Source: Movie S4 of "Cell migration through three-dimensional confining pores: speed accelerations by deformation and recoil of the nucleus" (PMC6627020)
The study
The authors film human HT1080 fibrosarcoma cells migrating through 3D collagen and through microdevices with narrow pores, and measure cell speed and nuclear shape over time.

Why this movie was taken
It follows a dual-colour HT1080 cell in high-density bovine collagen (3.3 mg/ml) at 37°C, by confocal microscopy. No drug or knockdown is named for this movie. Far left panel: nucleus (histone H2B-eGFP, green), cytoplasm (DsRed2, red) and collagen (reflection, white/grey). The other panels are computed, left to right: cell body outline and path; nucleus outline and path; overlay of nucleus outlines and path with the main movement axis (yellow-orange line); overlay of nucleus outlines at time points selected by the authors. Blue dots are centroids, joined by red path lines; segments in cyan, green, orange or yellow are long steps, and grey fill marks selected nucleus outlines. One frame every 5 min, 0 to 295 min (clock printed). No scale bar is visible in the two frames checked.

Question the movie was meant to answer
How do the position and shape of the cell body and nucleus change over time as the cell moves through dense collagen?

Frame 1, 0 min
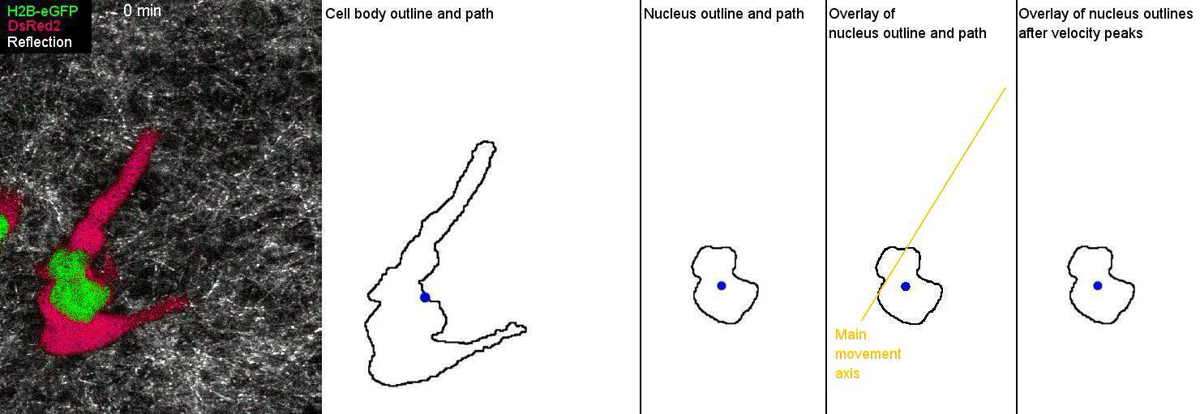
An HT1080 fibrosarcoma cell is threading itself through a dense mesh of collagen fibrils, seen by reflection, whose gaps are probably narrower than its nucleus. In other 3D studies, such cells extend actin-rich protrusions, grip fibrils through integrins, and use actomyosin contraction to pull the cell body forward, while surface proteases such as MT1-MMP widen the path; nuclear stiffness limits passage through tight pores [PMC6015082]. The cytoplasm squeezes through small gaps easily, but the nucleus, stiffened by chromatin and lamins, is the largest and least compliant part. The movie therefore tracks cell body and nucleus separately, asking whether nuclear advance and nuclear deformation go together.

At the start the cell is already polarised and its nucleus already deformed. DsRed2 fills a long, thick protrusion lying roughly along the later main movement axis, a thinner one branching from the broad cell base, and a dim, short process beside the nucleus between them, so several directions are still being held. H2B-eGFP shows a nucleus with a smaller lobe facing the long protrusion, a waist, and a larger lobe behind. This fits a nucleus partway through a tight gap, with collagen probably pinching the waist, although uneven cytoskeletal forces or a pre-existing lobed shape could look the same in one frame. Much of the cytoplasm still lies behind the nucleus.

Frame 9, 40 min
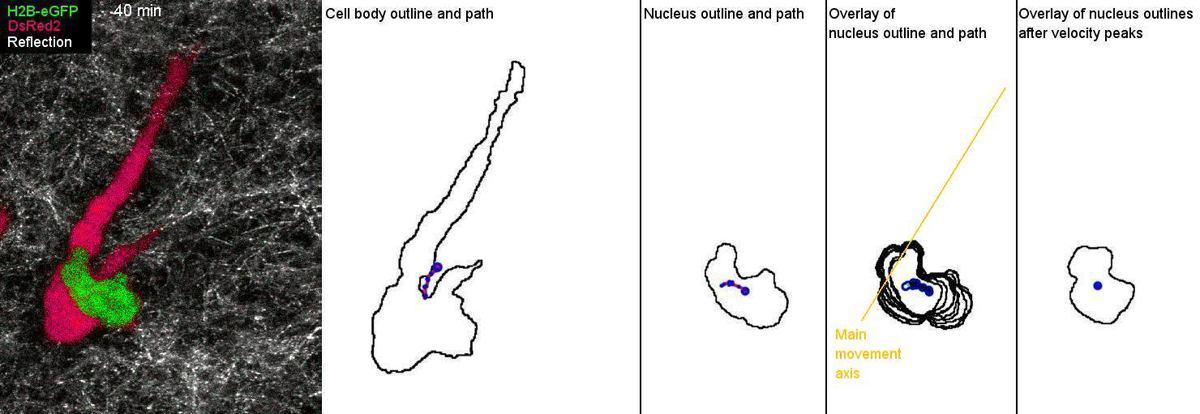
The cell commits its cytoplasm to the main axis while its nucleus stays stuck and bends. The long DsRed2 protrusion lengthens well ahead, and the competing branch from the cell base is withdrawn by about 25 min. The short process beside the nucleus, present from the start, persists and lengthens into a thin spike by 40 min, so a second direction is still being tested. The cell body centroid creeps forward, mostly through this redistribution, since the rear has barely advanced.

The nucleus's front lobe hardly moves, while its rear lobe swings sideways, fastest from 25 to 35 min, carrying the nuclear centroid off the axis and lengthening the nucleus by about a fifth. The waist has become a one-sided notch at the fork between the protrusions, which favours a nucleus bending around an obstacle, probably collagen, over the pinch from both sides I suggested earlier. Pulling toward both protrusions, or pushing by contraction behind, could produce this bend; neither force is visible here. Nuclear deformation is thus occurring without forward nuclear progress.

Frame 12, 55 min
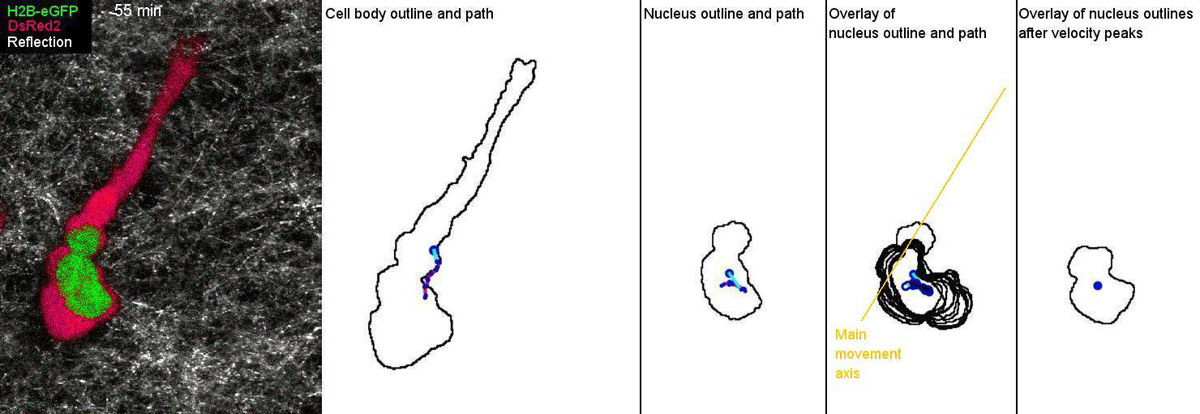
The nucleus breaks out of its stall in one fast step once the cell gives up its second direction. The process beside the nucleus persists to 45 min, shortens by 50 and is gone by 55. The nucleus changes little until 50 min, then its thin front tip swells into a round lobe inside the base of the long protrusion, while its rear lobe swings back toward the main axis. Nuclear and cell body centroids both take a long step, but most of the nuclear one is this sideways return, with only about a third as much motion along the axis.

The nucleus is now an hourglass whose narrow neck coincides with indented cytoplasm, so a two-sided pinch, probably by collagen, now looks likely here, which I had played down. Losing the side branch may have released a sideways pull, letting front traction or contraction from behind drive chromatin through. The cell's rear edge has barely advanced, so whole-cell retraction did not carry the nucleus forward.

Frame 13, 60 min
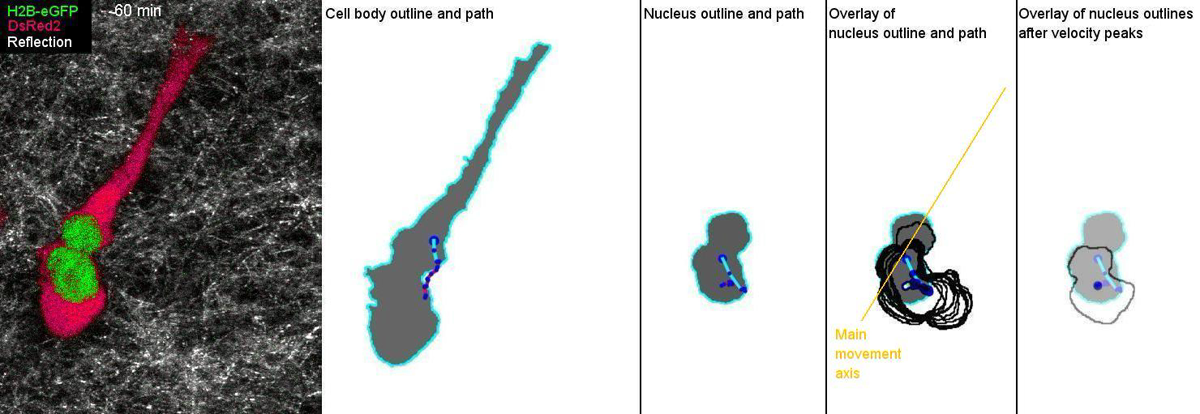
The nucleus keeps advancing through the constriction as the cell body behind it stays put. H2B-eGFP-labelled chromatin passes forward: the front lobe grows longer and rounder in the base of the long protrusion, while the rear lobe shrinks and leaves DsRed2-filled cytoplasm behind it. The neck stays almost in place, which strengthens the case for a fixed collagen pinch, though nuclear motion in depth could also alter lobe size.

The nuclear centroid takes a second long step, with more forward progress than the first but still more sideways motion, which carries it past its starting line to the opposite flank. The nucleus also shortens a little, by about a tenth or less since 50 min, so it is beginning to round up as it moves. Compared with the starting outline, the front lobe lies almost wholly in new territory.

The cell base narrows on the side where the nucleus had bulged, but its rear edge hardly moves. Traction from the anchored protrusion or local contraction just behind the nucleus could therefore drive the passage; neither is labelled. The cell body's step probably reflects cytoplasm shifting forward and better detection of the dim protrusion tip, more than new growth.

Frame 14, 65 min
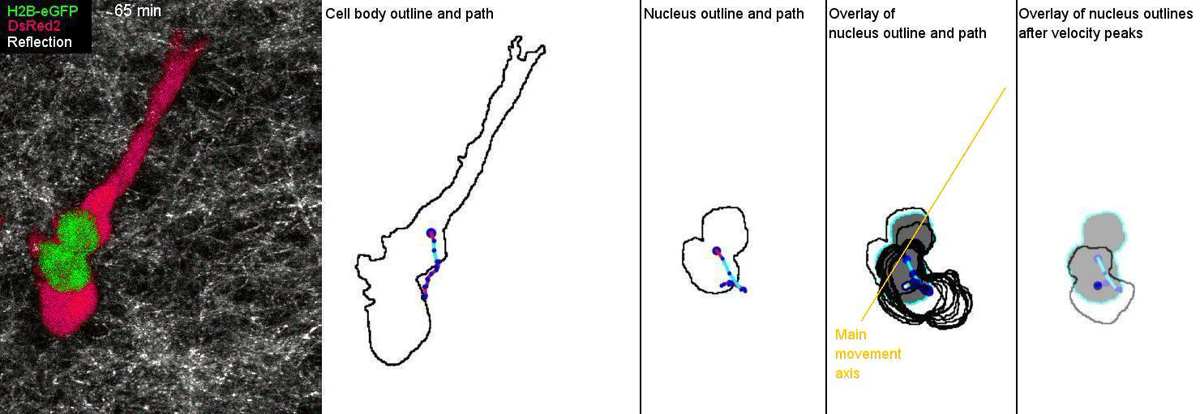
The nucleus keeps passing through the constriction, but more slowly. A little more chromatin shifts from rear to front, so the H2B-eGFP front lobe now holds about two-fifths of the projected nucleus and the rear lobe is still the larger. Both the leading and trailing edges of the nucleus advance slightly. Its centroid moves sideways at least as much as forward, without the long-step mark of the previous two intervals. The neck persists, and the cytoplasmic indentation beside it stays at nearly the same place, again favouring a fixed obstacle, probably collagen.

The cell's rearmost edge has not moved, although the base narrows further and a larger DsRed2-filled region now lies behind the nucleus. Nuclear translocation therefore still precedes rear retraction. Local contraction could be emptying the base sideways, or the base may simply be collapsing as the nucleus leaves. The rear lobe presses toward the opposite flank, where the cell margin bulges outward. The protrusion tip looks forked, perhaps probing between fibrils, though its signal is dim.

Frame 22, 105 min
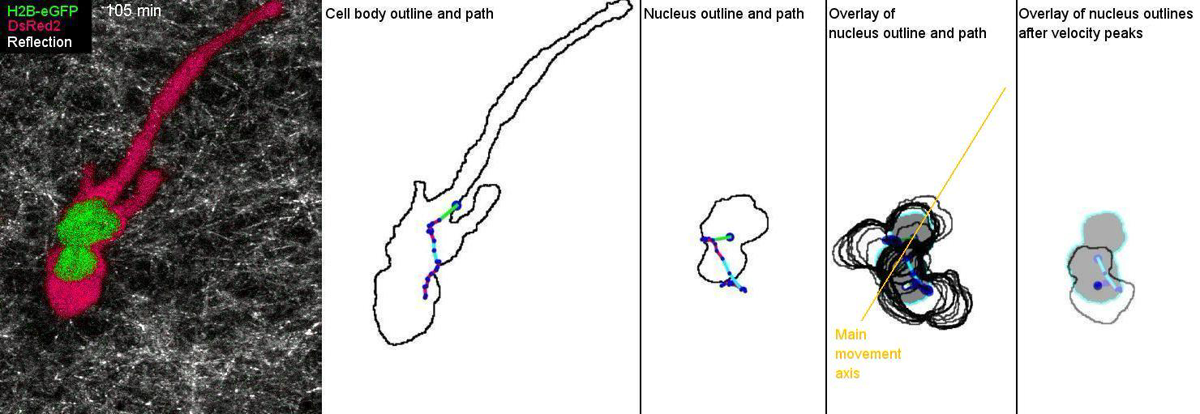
The nucleus repeats its earlier detour on the opposite flank, and again moves on only when the side process is lost. The bulge I saw at 65 min grows into a side process, and the rear nuclear lobe follows into it, lying nearly crosswise by 90 min, while the front lobe stays almost stalled. The process has rounded up by 100 min and is gone at 105. In that last step the rear lobe swings back and shrinks, and the front lobe grows from about a third to two-thirds of the projected nucleus, so chromatin probably passes forward through the neck, which re-forms almost exactly where it lay at 60 min.

Both centroids take a long step; the nuclear one is about half sideways recovery and half forward progress. A second release after losing a branch supports competing pulls on the nucleus, though contraction collapsing the side pocket could also eject it. The cell's rear edge advances slightly before about 85 min and then holds, so it does not drive the snap. The leading protrusion lengthens to the field edge, while two small branches sprout from its base, again testing other routes.

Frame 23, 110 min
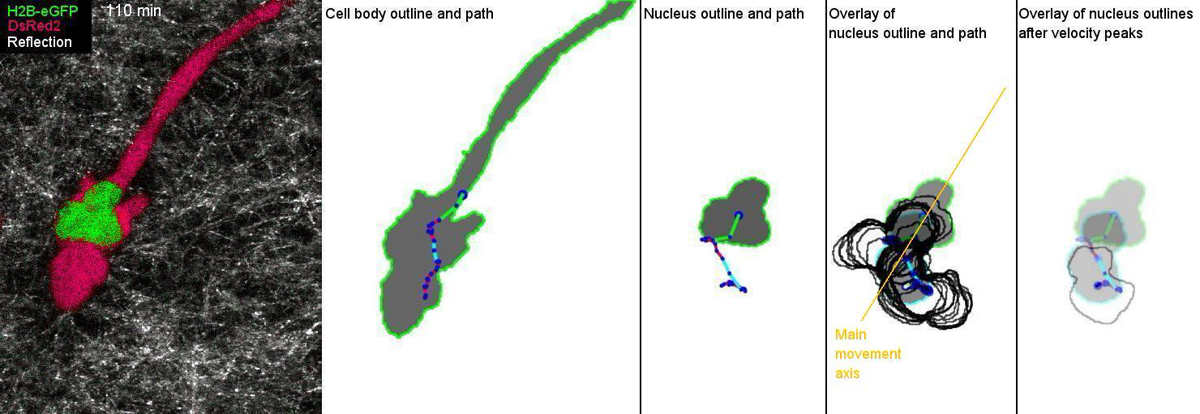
The nucleus clears the constriction it has been threading since about 55 min and rapidly rounds up. The whole rear H2B-eGFP lobe slips through in this one interval, the trailing nuclear edge now sits where the neck was, and the nucleus loses about a sixth of its length and much of its elongation. The nuclear centroid takes another long step, the largest so far, this time almost wholly forward. The DsRed2-filled cell body keeps its indentation there with no nucleus inside, so a fixed collagen pore remains the likeliest cause, though a local contractile cortex could also hold this shape.

The rounding fits elastic recoil once the pinch is passed, or a push from behind. It is incomplete: the nucleus spreads broadly across the space ahead and pushes a narrower bud into the base of the long protrusion, leaving a new notch at the fork, so deformation at the next narrow passage starts at once.

The cell's rear edge advances only slightly, leaving a nucleus-free base behind. Both small branches shorten, so the escape again accompanies loss of side routes. Front traction or contraction behind the nucleus could each have driven it.

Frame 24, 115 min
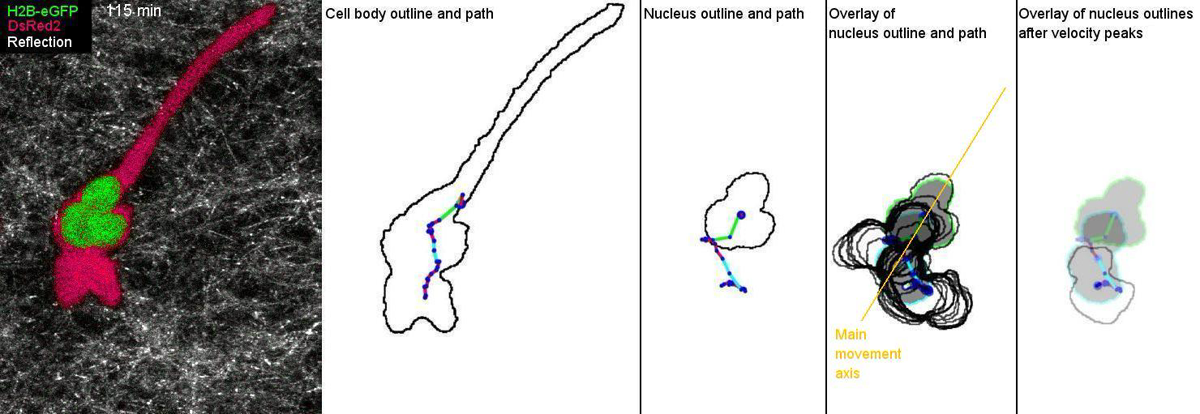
The nucleus stops its fast run once it is past the constriction and mostly changes shape on the spot. Its centroid barely moves, but chromatin shifts into the front lobe, which lengthens a little into the base of the long protrusion, while the trailing part rounds up. A cleft remains between the lobes, so the nucleus has not recovered fully and is probably engaging the next narrow passage.

Both small branches are now almost completely lost, leaving smooth cell margins around the nucleus. Because this happens without a nuclear jump, losing side branches is not enough to trigger one, which weakens the link I drew earlier.

The emptied cell base broadens and its rear edge becomes two-lobed instead of retracting, and the cell centroid slips back slightly as the protrusion thins. Contraction may have relaxed, letting cytoplasm spread rearward, or a central fibril may indent the rear. The cytoplasmic waist keeps its position and width, again favouring a fixed pore.

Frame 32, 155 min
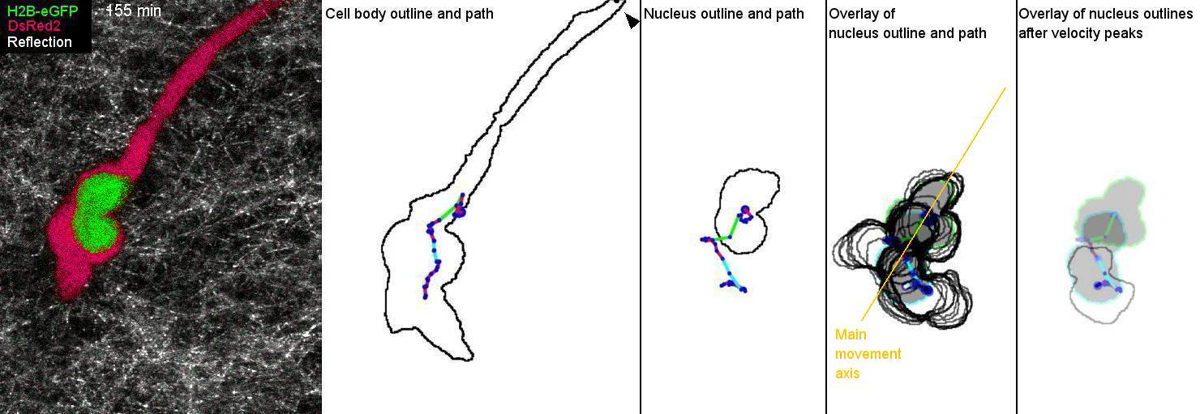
The nucleus stays parked beyond the constriction and bends, while the cell first lets its rear spread and then pulls it in. Its centroid only wanders, but its broad rear part narrows and its front lobe thickens in the base of the long protrusion. By 155 min the H2B-eGFP nucleus is a kidney shape with two similar lobes, wrapped around an indentation that the cell margin shares, so it is probably hooked on a collagen obstacle there.

One rear lobe extends backward to about 135 min, starts shortening at 140, and is gone by 150, leaving one tapered tail, with DsRed2-filled cytoplasm now beside the nucleus. Rear contraction or adhesion release, neither labelled, could explain this; it shifts cytoplasm forward without visibly moving the nucleus on.

The waist's indentation on that cytoplasm-filled flank disappears, so the pore was less fixed than I argued: collagen may have yielded or been cleaved, or the cortex relaxed. The cell outline and path stop updating once the protrusion leaves the field at 135 min, so they miss this retraction.

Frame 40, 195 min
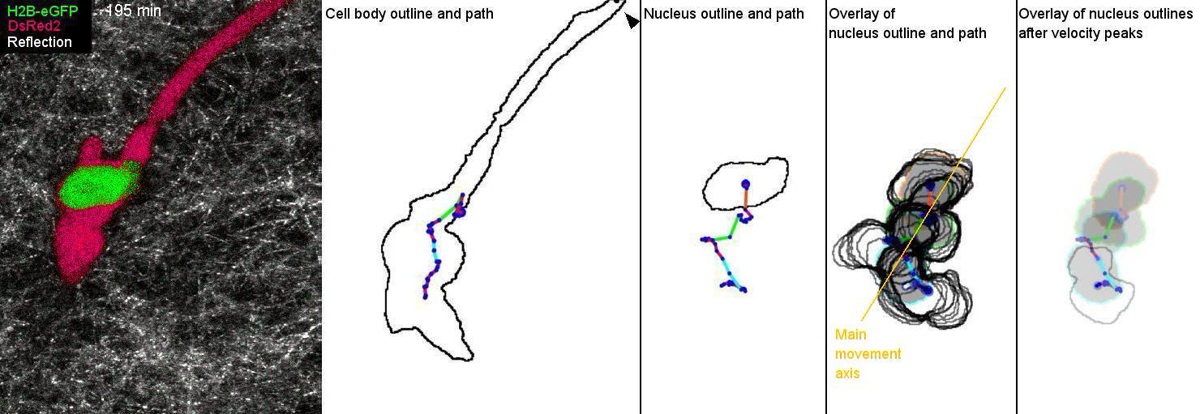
The nucleus unhooks, jumps forward and rounds up, then stalls crosswise at a new fork. Between 155 and 160 min its front advances, its rear lobe is mostly drawn in past the obstacle, and the kidney shape collapses into a compact, nearly convex one about a fifth shorter. The centroid takes a long step, mostly forward, then stays nearly still. A nucleus-free waist of cytoplasm is left just behind by 165 min, so the nucleus has probably cleared a narrow place there. No side branch is visible at 155 min, so branch loss is not required for a jump. The step instead follows the rear's retraction, so contraction behind the nucleus probably contributed, although front traction or recoil of the bent nucleus could also have acted.

By 165 min two new DsRed2 buds appear at the front flank; the one beside the long protrusion becomes a process still there at 195. The nucleus meanwhile lengthens again, flattening and turning crosswise behind both bases, with one corner pointing into the long protrusion. It is probably pressed against collagen in the fork, or stretched by competing pulls. The cytoplasm behind tapers and its rear edge creeps forward, so this advance does not move the nucleus.

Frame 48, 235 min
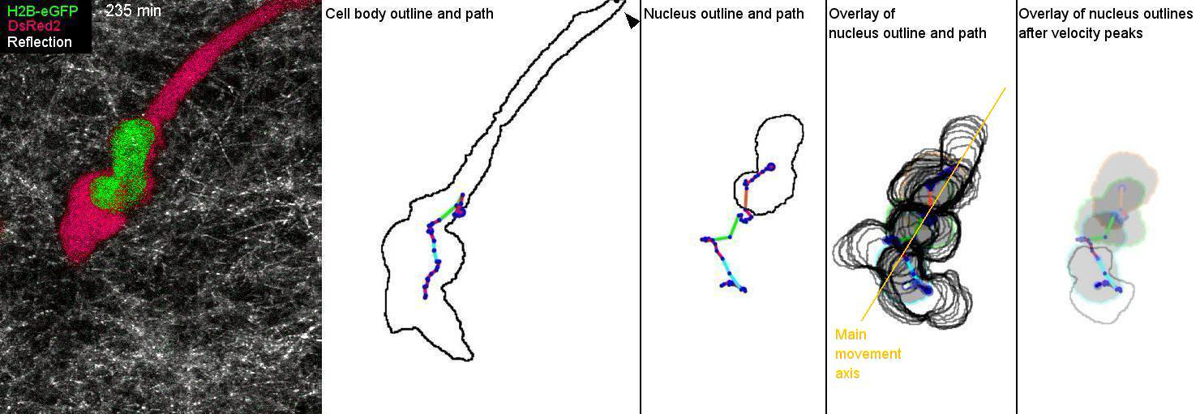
The nucleus ends its crosswise stall by feeding chromatin gradually into the long protrusion, as the competing process is lost. That process is a stump by 200 min and gone by 210, while a small H2B-eGFP bud enters the protrusion base and swells into a round lobe. The lobe then lengthens more slowly, growing from about a quarter of the projected nucleus at 200 min to more than half by 225 and most of it by 235, as the rear lobe shrinks. The back of the nucleus advances less than half as far as the front, so the nucleus elongates as it redistributes; no step is marked as long, unlike the earlier snaps.

The neck becomes a one-sided notch on the flank where the branch forked off, favouring bending around a collagen obstacle there, although cortical tension could shape it too. The DsRed2-filled base widens around the entering lobe, so cell or matrix is yielding.

The cell's rear creeps forward, clearly less than the nuclear front. Traction ahead, or contraction squeezing the nucleus from behind, could drive this transfer; stretching of the nucleus along its path fits pulling somewhat better. From about 225 min a dim chromatin flank spreads at the rear on the side away from the notch, so part of the nucleus probably lies out of focus and lobe sizes are approximate.

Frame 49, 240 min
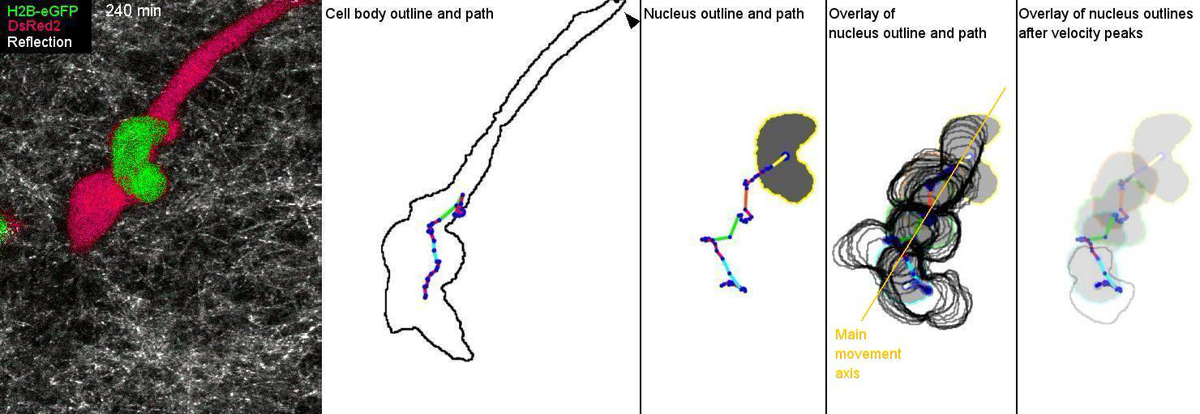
The nucleus jumps again after its slow transfer, this time by freeing its rear lobe. The bright H2B-eGFP lobe lodged in the cell base disappears in one interval, while the dim chromatin that had already spread along the opposite flank by 230 to 235 min becomes a bright, round lobe there, and the cell margin bulges around it. Chromatin has thus probably finished moving across, partly from another depth, and the front edge in the long protrusion hardly advances. The centroid makes a marked long step, mainly along the main axis.

The nucleus shortens by about a tenth or more and becomes less elongated, but it is not relaxed: it curves like a kidney, and its deep notch now faces the opposite flank from the main one at 235 min. It has probably slipped off one obstacle and wrapped around another, likely collagen, though uneven cortical tension could contribute. Fibrils near the nucleus shift slightly more than those far away, hinting that the matrix is loaded as the lobe moves.

The nucleus-free DsRed2 tail narrows and its rear tip advances, so actomyosin contraction behind the nucleus probably helped eject the lobe. Front traction or recoil of the bent nucleus remains possible. The competing process was lost by 210 min, so its withdrawal did not immediately trigger this jump. A small new DsRed2 bump appears at the long protrusion's base.

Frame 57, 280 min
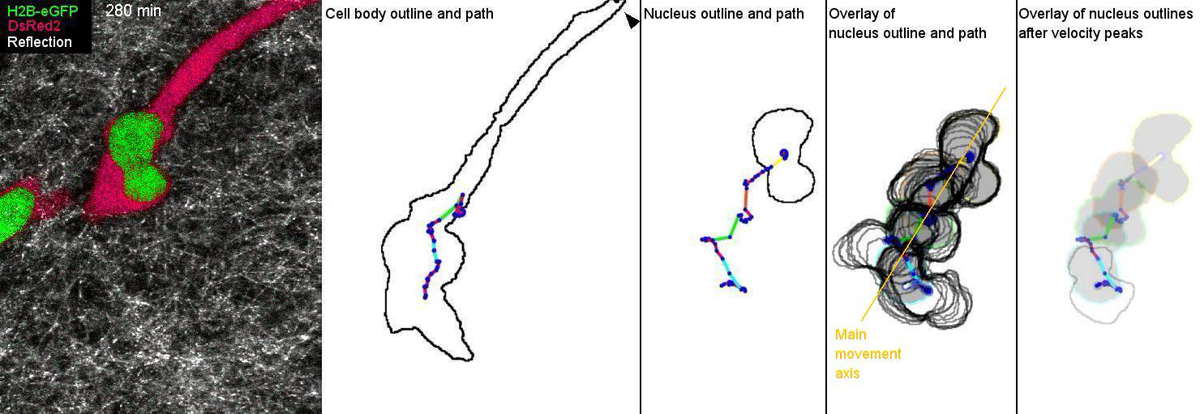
The nucleus stalls again after its jump and changes from a kidney to an hourglass, while the cell draws in its rear. Its centroid stays almost still until a slight forward drift at the end. The deep notch from 240 min becomes shallower by 245, and an indentation then develops on the opposite flank, perhaps from collagen pinching both sides. The H2B-eGFP front lobe stays about twice the size of the rear one, as it was at 240 min, so this is reshaping in place and shows little or no chromatin transfer through the neck.

The DsRed2-filled tail shortens, mostly after 255 min, and its cytoplasm gathers beside the rear lobe. Rear contraction or adhesion release could do this, but it brings no immediate nuclear jump, so tail retraction alone is not enough. The new bump at the protrusion base grows into a short side process by 250 to 260 min and is then withdrawn, again without a jump.

A second cell moves in from behind, its process reaching toward the retracting tail; it may be following the same matrix track, but contact is uncertain.

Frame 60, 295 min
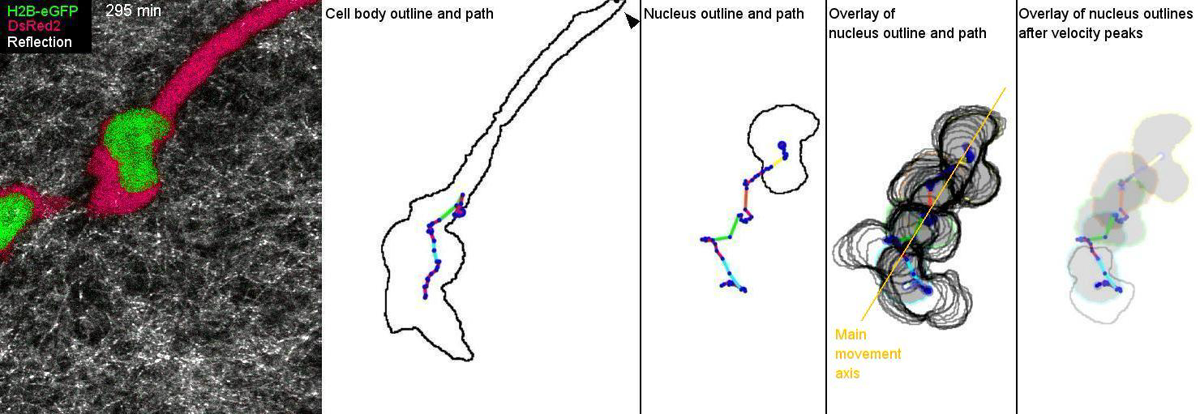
The nucleus resumes a slow creep toward the long protrusion, but makes no jump before the movie ends. Chromatin now shifts forward: the H2B-eGFP front lobe broadens and pushes a blunt corner into the protrusion base, most clearly by 290 min, while the rear lobe narrows and its back edge advances. The neck is wider and less distinct by 295 min, so the hourglass becomes a bent mushroom shape about a tenth shorter than at 280. The nucleus can therefore shorten gradually as well as in snaps, though tilting in depth could contribute.

The DsRed2-filled rear tip hardly moves as cytoplasm fills the space behind the nucleus and a rounded flank bulges beside it. Front traction or local contraction around the nucleus is therefore likelier here than tail retraction. The second cell's process makes no net advance, weakening the idea that it is following.

Overall, nuclear progress alternated between stalls with bending or elongation, slow transfer, and sudden release in which the nucleus shortened and rounded, though never completely. Neither losing a branch nor retracting the tail consistently predicted release; collagen confinement probably set the stalls.

